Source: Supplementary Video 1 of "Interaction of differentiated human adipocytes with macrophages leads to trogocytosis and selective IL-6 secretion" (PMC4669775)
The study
The authors differentiate human adipocytes in culture, from subcutaneous fat precursor cells or from the SGBS preadipocyte line, add macrophages grown from human blood monocytes, and study how the two cell types interact and which cytokines are released.

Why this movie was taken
To follow living cells in the coculture over time. Adipocytes were stained beforehand with Nile red (lipid droplets) and Hoechst 33342 (nuclei); macrophages were then layered on top at 5:1. Adipocytes are the much larger cell type. The frames overlay a grey transmitted-light image with green and blue; green is presumably the Nile red signal in false colour and blue Hoechst, but no colour key is given. No macrophage dye is mentioned for the time-lapse, and which adipocyte source was used is not stated. The methods give one image every 5 min for 15 h on an inverted microscope at controlled temperature and CO2; the 91 frames do not match this exactly, so the real interval is uncertain. No clock is printed. Scale bar 0.05 mm.

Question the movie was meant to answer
How do macrophages and adipocytes behave towards each other in coculture, and does the distribution of the labelled lipid change over time?

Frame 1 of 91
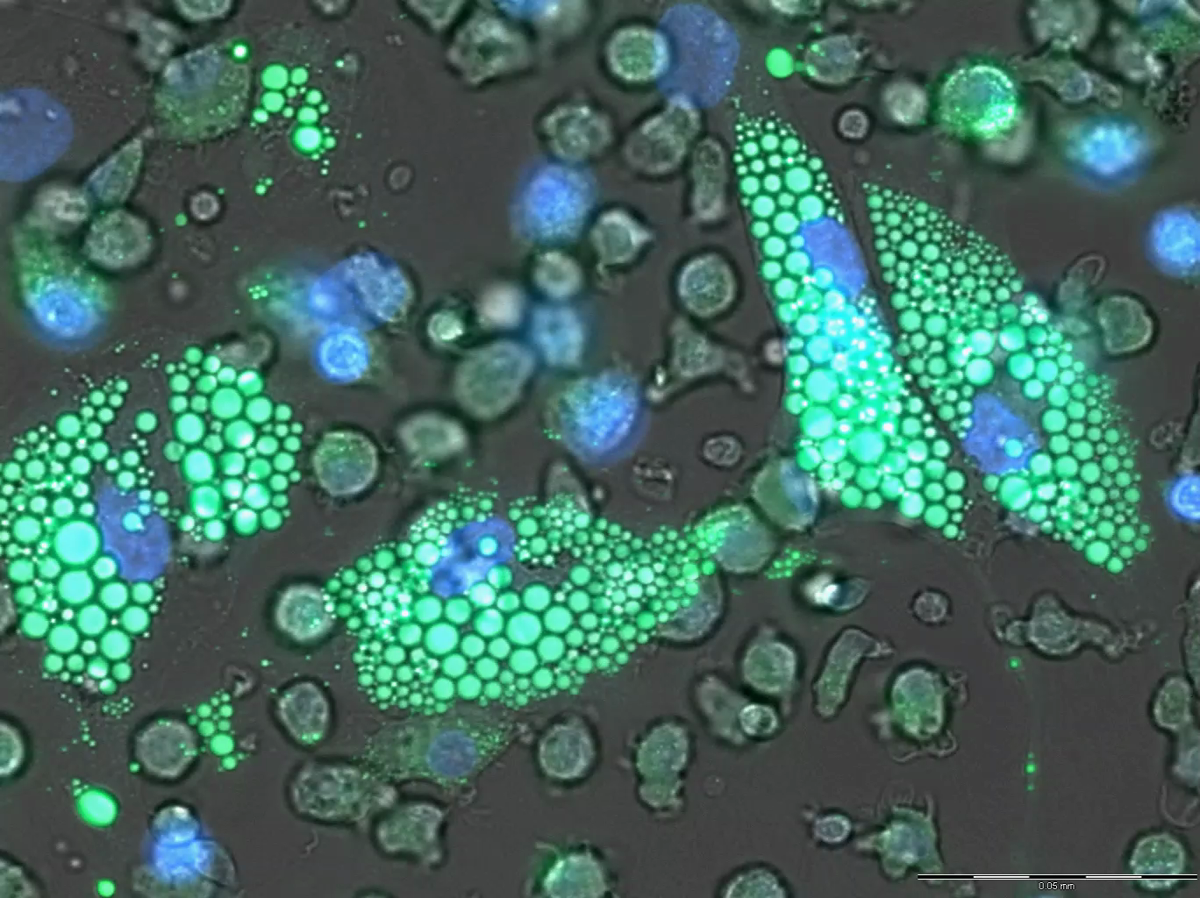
The adipocytes here store triglyceride in many separate droplets, as in vitro differentiated human fat cells usually do instead of forming one large vacuole. Four or so large cells are packed with Nile red-positive droplets, up to roughly 7 µm across, which crowd and indent their Hoechst-stained nuclei; the two droplet masses of the left pair show only one nucleus between them, so they may be one cell. Normally each droplet is enclosed by a phospholipid monolayer and coat proteins that control lipolysis, so lipid leaves an intact cell mainly as fatty acids and glycerol. Macrophages add another route: they can engulf dying fat cells, debris or free droplets and store or break down the lipid. The experiment asks whether they take up adipocyte lipid, and whether living adipocytes are also affected.

The many smaller cells, about 12 µm across, are probably macrophages. Most lack a distinct Hoechst nucleus, as expected if they were added after staining, though a few are already bright. Many are still round, while others are elongated or ruffled, so some are already spreading and probing, and several touch adipocyte edges. Larger, paler nuclei without droplets probably belong to undifferentiated precursors.

Lipid is already found outside the big adipocytes, as loose-looking droplet clusters and as faint or punctate signal in some small cells. That could be early uptake, debris from damaged adipocytes, small immature fat cells whose edges are too thin to see, or dye redistributing into membranes; one frame cannot separate these.

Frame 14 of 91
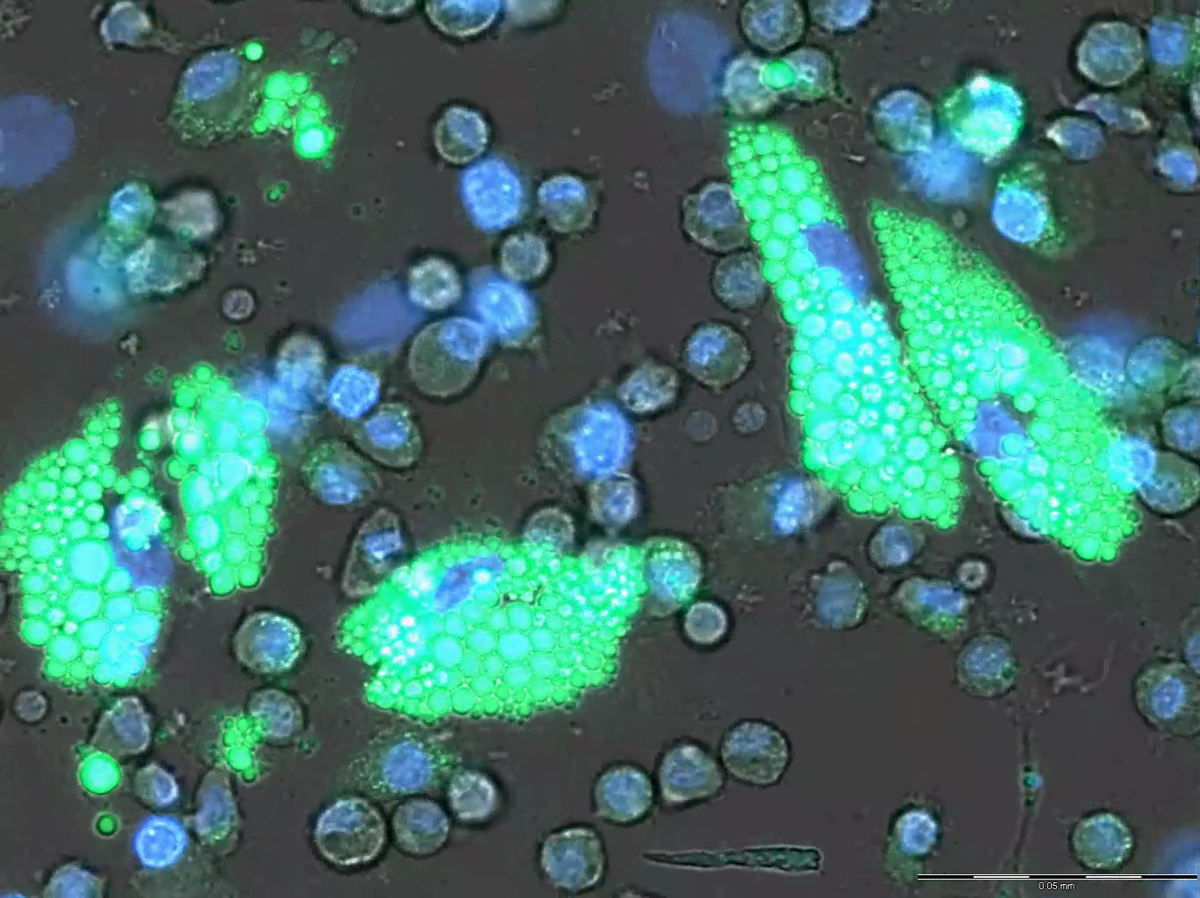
The small, presumed macrophages acquire Hoechst-stained nuclei throughout the field, including cells far from any adipocyte. Dye has therefore probably reached them through the medium, from residual stain or from labelled cells, so Hoechst no longer separates the two populations. Nile red can also redistribute between membranes, so faint or punctate signal in a small cell is not proof of lipid engulfment.

Most of these cells have also withdrawn their elongated or ruffled shapes and rounded up, but still move. Weak adhesion or stress from dye and illumination could explain the rounding. Several settle on fat cells: one slides onto the lower end of the left pair, another comes to lie over its nucleus, and a third docks on the outer flank of the opposite pair. Near that pair's tip, a macrophage already touching a loose droplet about 5-6 µm wide is joined by a second, and the droplet now overlaps both outlines, contact that could precede uptake.

The lowest adipocyte progressively retracts its droplet-filled process by roughly 15 µm, drawing its lipid into a compact body. Cortical contraction or loss of adhesion is likely; the contacting macrophage need not be the cause. The main droplet stores remain, with no clear bulk transfer; focus drift makes their brighter, merged look unreliable evidence of fusion or lipid gain.

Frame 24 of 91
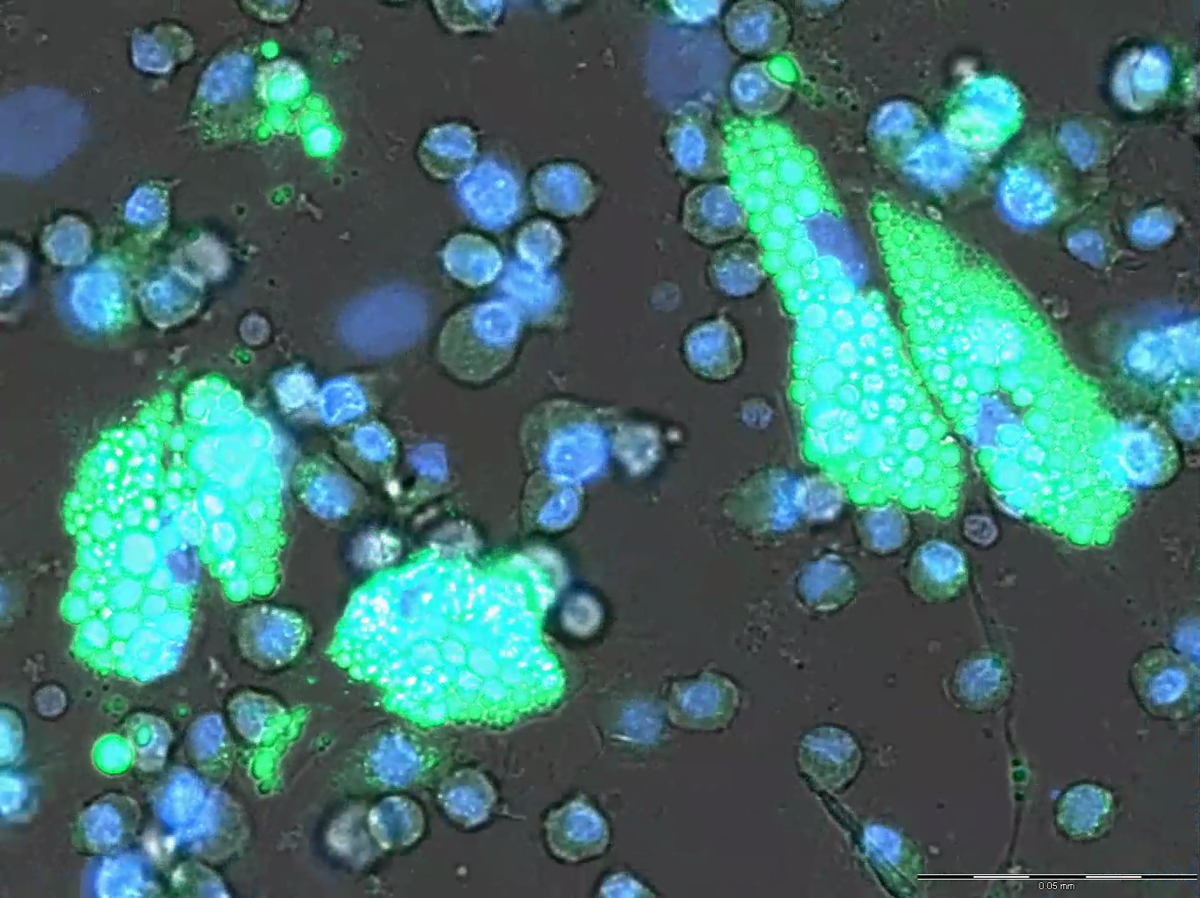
Small, presumed macrophages are now handling free lipid directly, the strongest sign of uptake so far. Near the lower edge of the left adipocyte pair, a free droplet about 4 µm wide is pressed against a larger droplet by one of these cells, then ends up within the outline of a neighbouring one and stays there, while the larger droplet remains outside. This looks like phagocytosis, though the droplet could still lie on the cell's surface. Elsewhere, loose droplets stretch or shift where these cells touch them, including the one flanked earlier, which now trails a string of lipid, probably because the cells' actin-driven traction pulls on them. Such scavenging needs no attack on an intact fat cell.

The lowest adipocyte keeps contracting, its length falling from roughly 55 to 43 µm. In the left pair, the outer droplet mass shifts bodily by 8-9 µm toward the inner one and closes most of the gap between them. Both movements are fastest in the last few frames, about 6 µm in each, so the two may share a trigger or a mechanical link; detachment, contractility or photostress could explain them. The adipocytes of the opposite pair only creep, their lower ends rising 2-3 µm, although macrophages touch them too, so contact alone does not produce the larger contraction. Most lipid remains in the adipocytes.

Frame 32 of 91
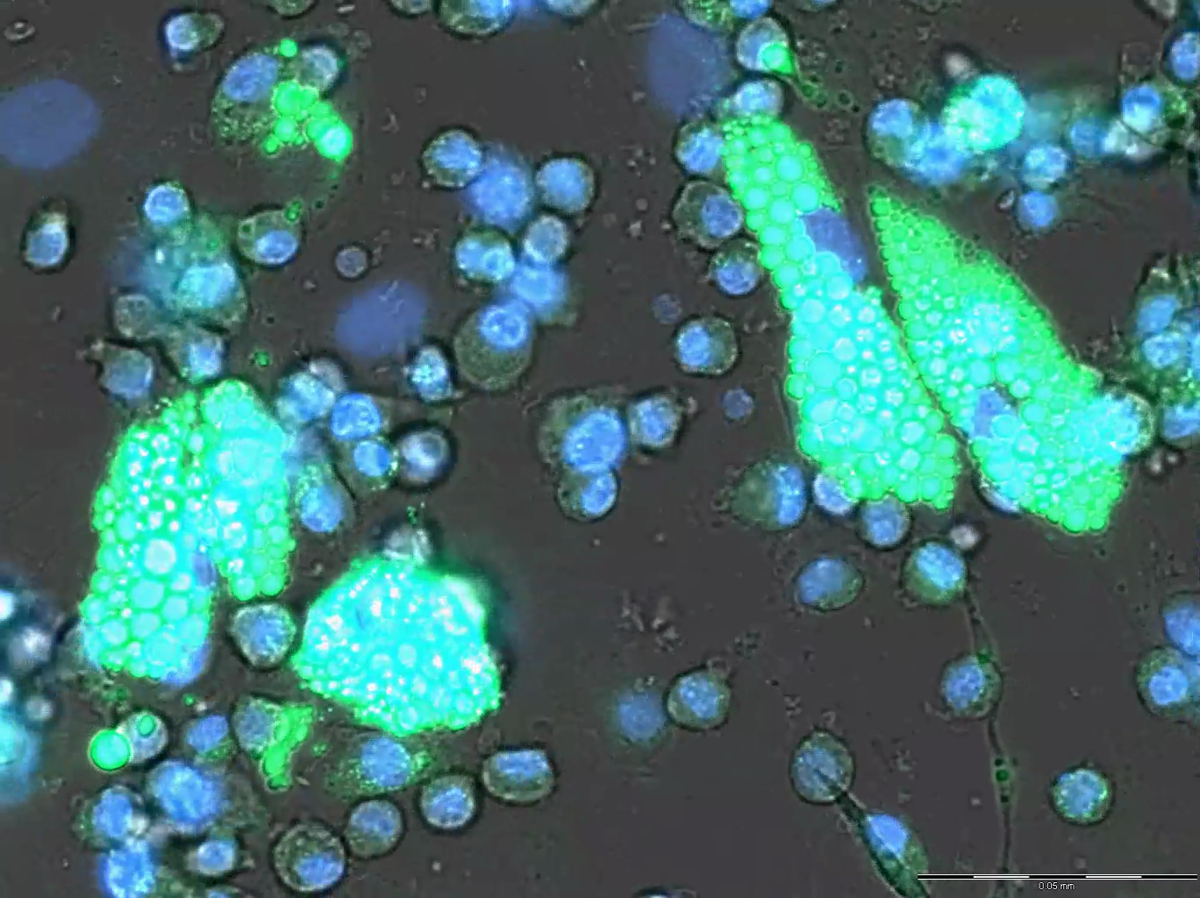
The lowest adipocyte is now being displaced as well as contracting. Its receding side moves about 11 µm and its opposite side about 7 µm in the same direction, toward the left pair, while its length falls to roughly 38 µm. Most of the movement comes in an early burst, then slows, as if some adhesions gave way and tension drew the cell toward those that held. Macrophage pulling is possible but unproven: one on the receding side initially travels with it, while another near its top leaves. The outer mass of the left pair shifts a further 4 µm toward its neighbour; in the opposite pair the lower ends rise only 1-2 µm.

Presumed macrophages are clearly motile. One beside the left pair stretches out, migrates and re-rounds, while others reach the pair's upper edge, so their earlier rounding was not simply irreversible damage.

The small droplet stays within its macrophage's outline, strengthening the case for uptake; its larger neighbour, about 7 µm wide, remains outside. Near the tip of the opposite pair, the other handled droplet passes from the edge of one macrophage to the next and is drawn into a teardrop, its point leading to the lipid string left on the substrate. That is what traction by the second cell against a tethered droplet would produce. The adipocytes' main stores remain in place.

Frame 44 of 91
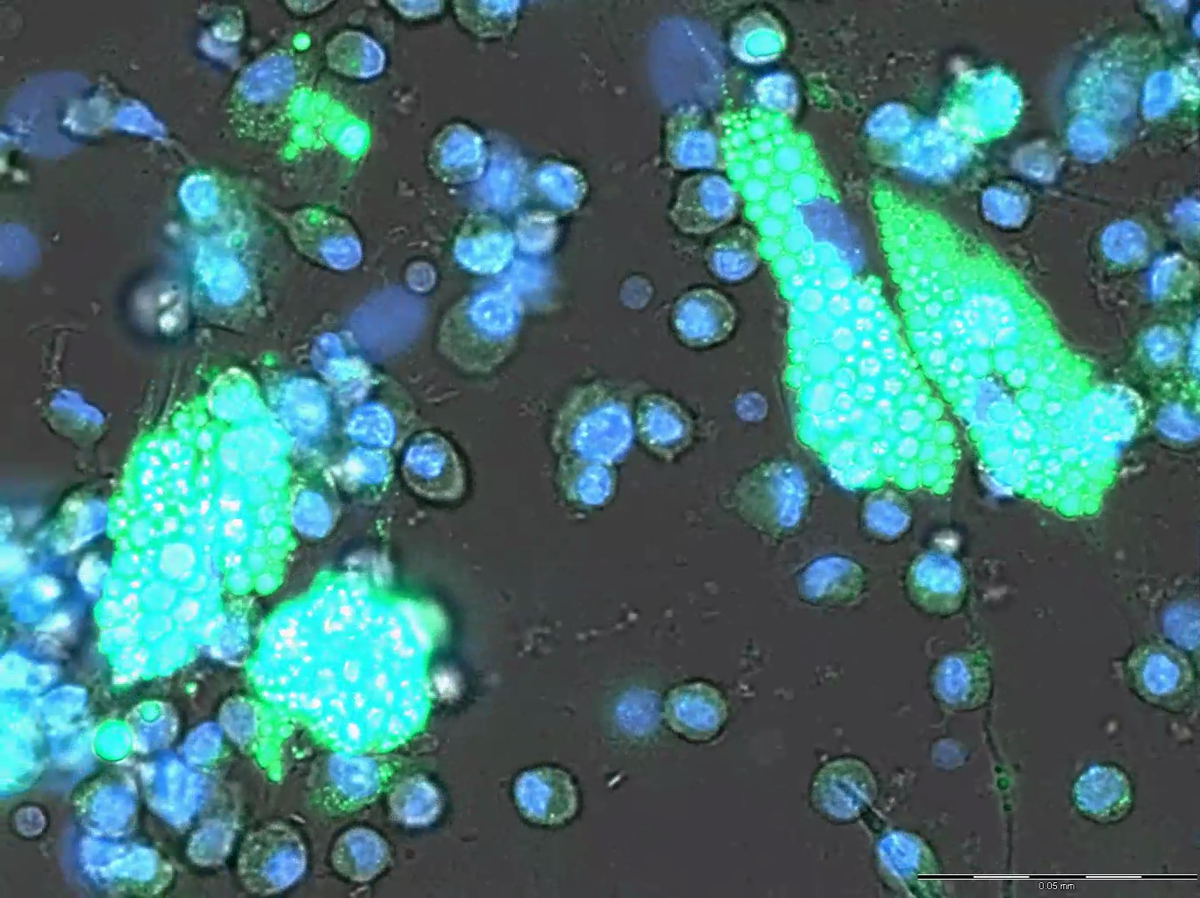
A presumed macrophage at the tip of the opposite adipocyte pair now appears to have engulfed lipid. The teardrop pulled against it loses its tail early in the interval and remains as an oval droplet, about 6.5 by 4.5 µm, inside the cell's outline, which fits traction followed by phagocytic closure and recoil of the stretched lipid. This is the second likely uptake. The first droplet also stays inside its macrophage's outline, while its larger neighbour, only slightly wider than the oval one, is still outside, so size alone may not explain the difference.

The lowest adipocyte travels about 8-12 µm further toward the left pair and rounds to roughly 33 µm across, slowing late. It is probably losing substrate adhesion. The macrophage caught in the narrowing gap is squeezed against the left pair, and the adipocyte's advancing edge runs up against a loose droplet cluster held by another macrophage, so that free and stored lipid now touch. Fine fibres at the left pair's upper edge, where the outer mass still shifts by 2-3 µm, are probably retraction fibres.

A piled-up cell aggregate moves in against this outer mass, bringing more contact but no visible rupture. The opposite pair draws in its lower ends by only 2-3 µm, and the main lipid stores stay in the adipocytes.

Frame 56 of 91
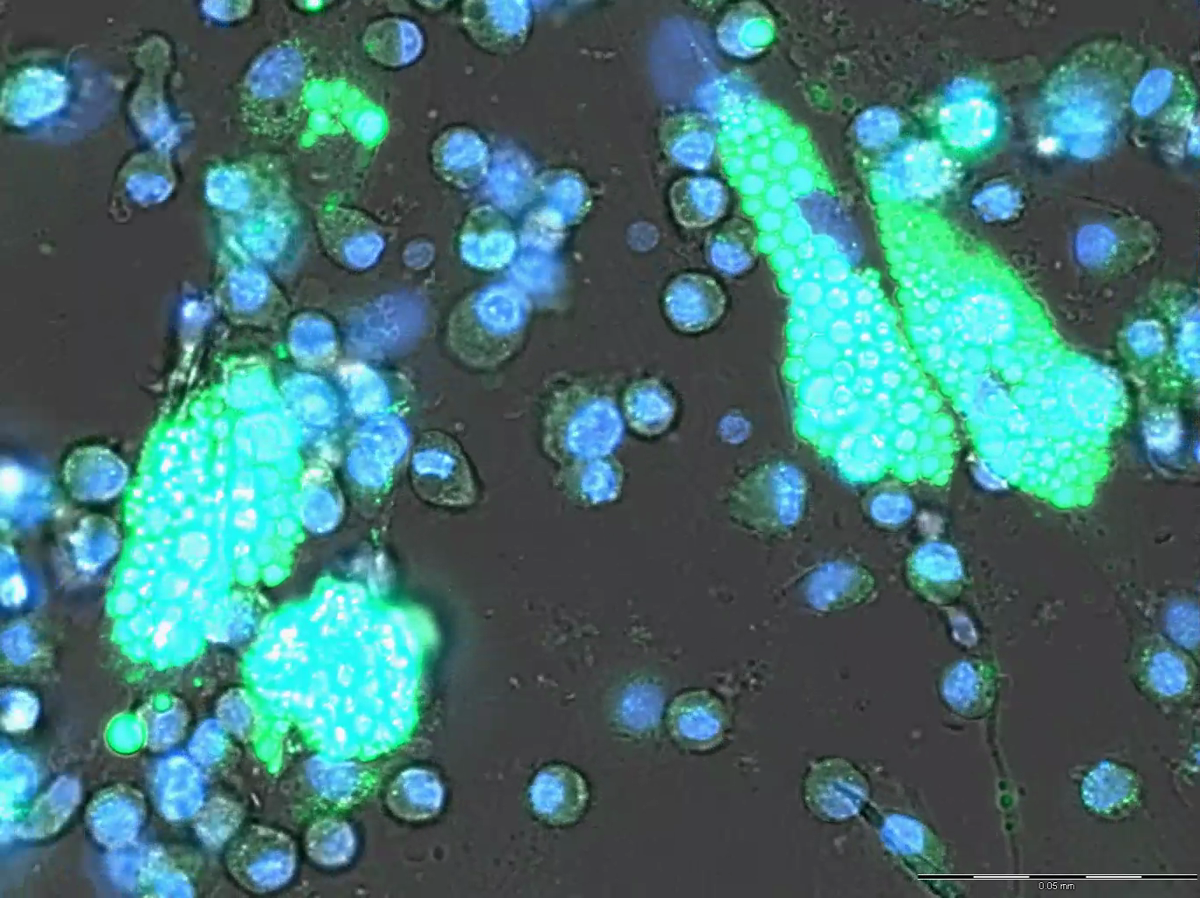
The macrophages keep crawling, while adipocyte contraction has nearly stopped. The lowest adipocyte stays rounded at about 33 µm and drifts only 1-2 µm, suggesting that its tension now balances its remaining adhesions, without visible rupture. The left pair moves as a unit instead: both of its droplet masses shift about 3 µm, sideways and toward the upper fibres, and its lower end is drawn up with them. Movement of the whole body toward the fibres suggests that these still hold tension.

The piled-up aggregate beside that pair loosens and backs away early on, leaving separate macrophages and an intact lipid store, so this contact was transient and not visibly destructive. Above the pair, one presumed macrophage extends down to its upper edge, and another ruffles and elongates along the fibres there, probably using them as a track. At the opposite pair, cells also shift onto the upper tips, including the macrophage that had earlier held the teardrop.

The engulfed oval droplet travels with its macrophage, supporting internalisation. The first, smaller droplet also moves with its cell but now sits at the rim and at times bulges past it, so surface attachment remains possible. The larger droplet is still outside. Lipid uptake thus remains local, with no visible bulk transfer.

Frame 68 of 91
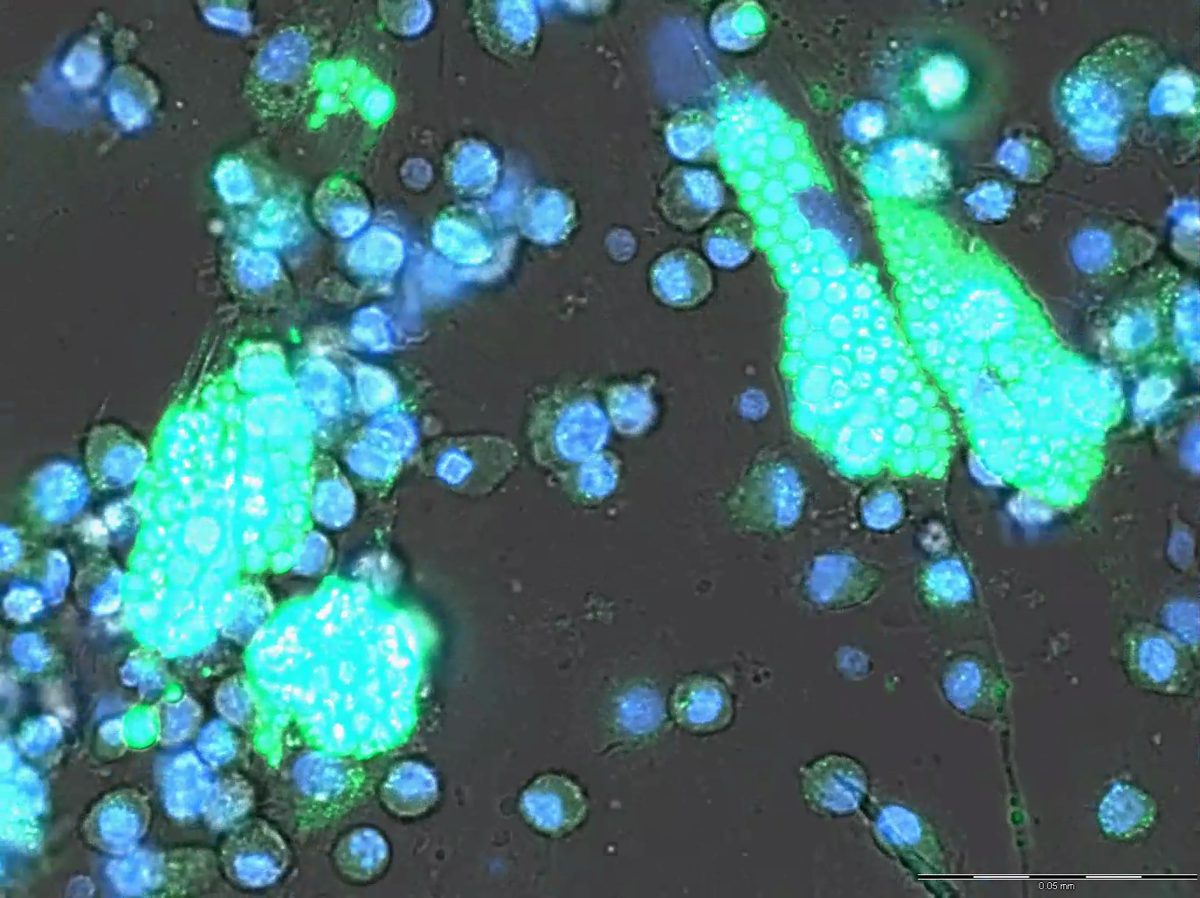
Some macrophages scan the fat cells and move on, while others stay put without visible attack. The one elongated along the fibres above the left pair slides down to the adipocyte edge early on, then can no longer be followed against its lipid. Another leaves that edge toward the nearby cluster, and later cells move back from it. By contrast, a macrophage docked on the outer flank of the opposite pair is present throughout, pressed over the edge of an adipocyte that keeps its outline. A lipid-bright small cell lifts off near the tip of the same pair, so its defocused glow is no measure of uptake.

The left pair again shifts as a whole, both masses moving 3-4 µm, obliquely toward the upper fibres, which stand out more clearly, as expected if old adhesions still tether it. The lowest adipocyte and the opposite pair barely change, and no adipocyte visibly ruptures.

The larger free droplet shifts about 3 µm and now overlaps a macrophage's outline, possibly the start of uptake, though one cell lying over it would look similar. The oval droplet changes position but remains inside its macrophage, further supporting internalisation. The smallest now protrudes over the edge of its cell, which makes attachment to the surface more likely than a closed phagosome.

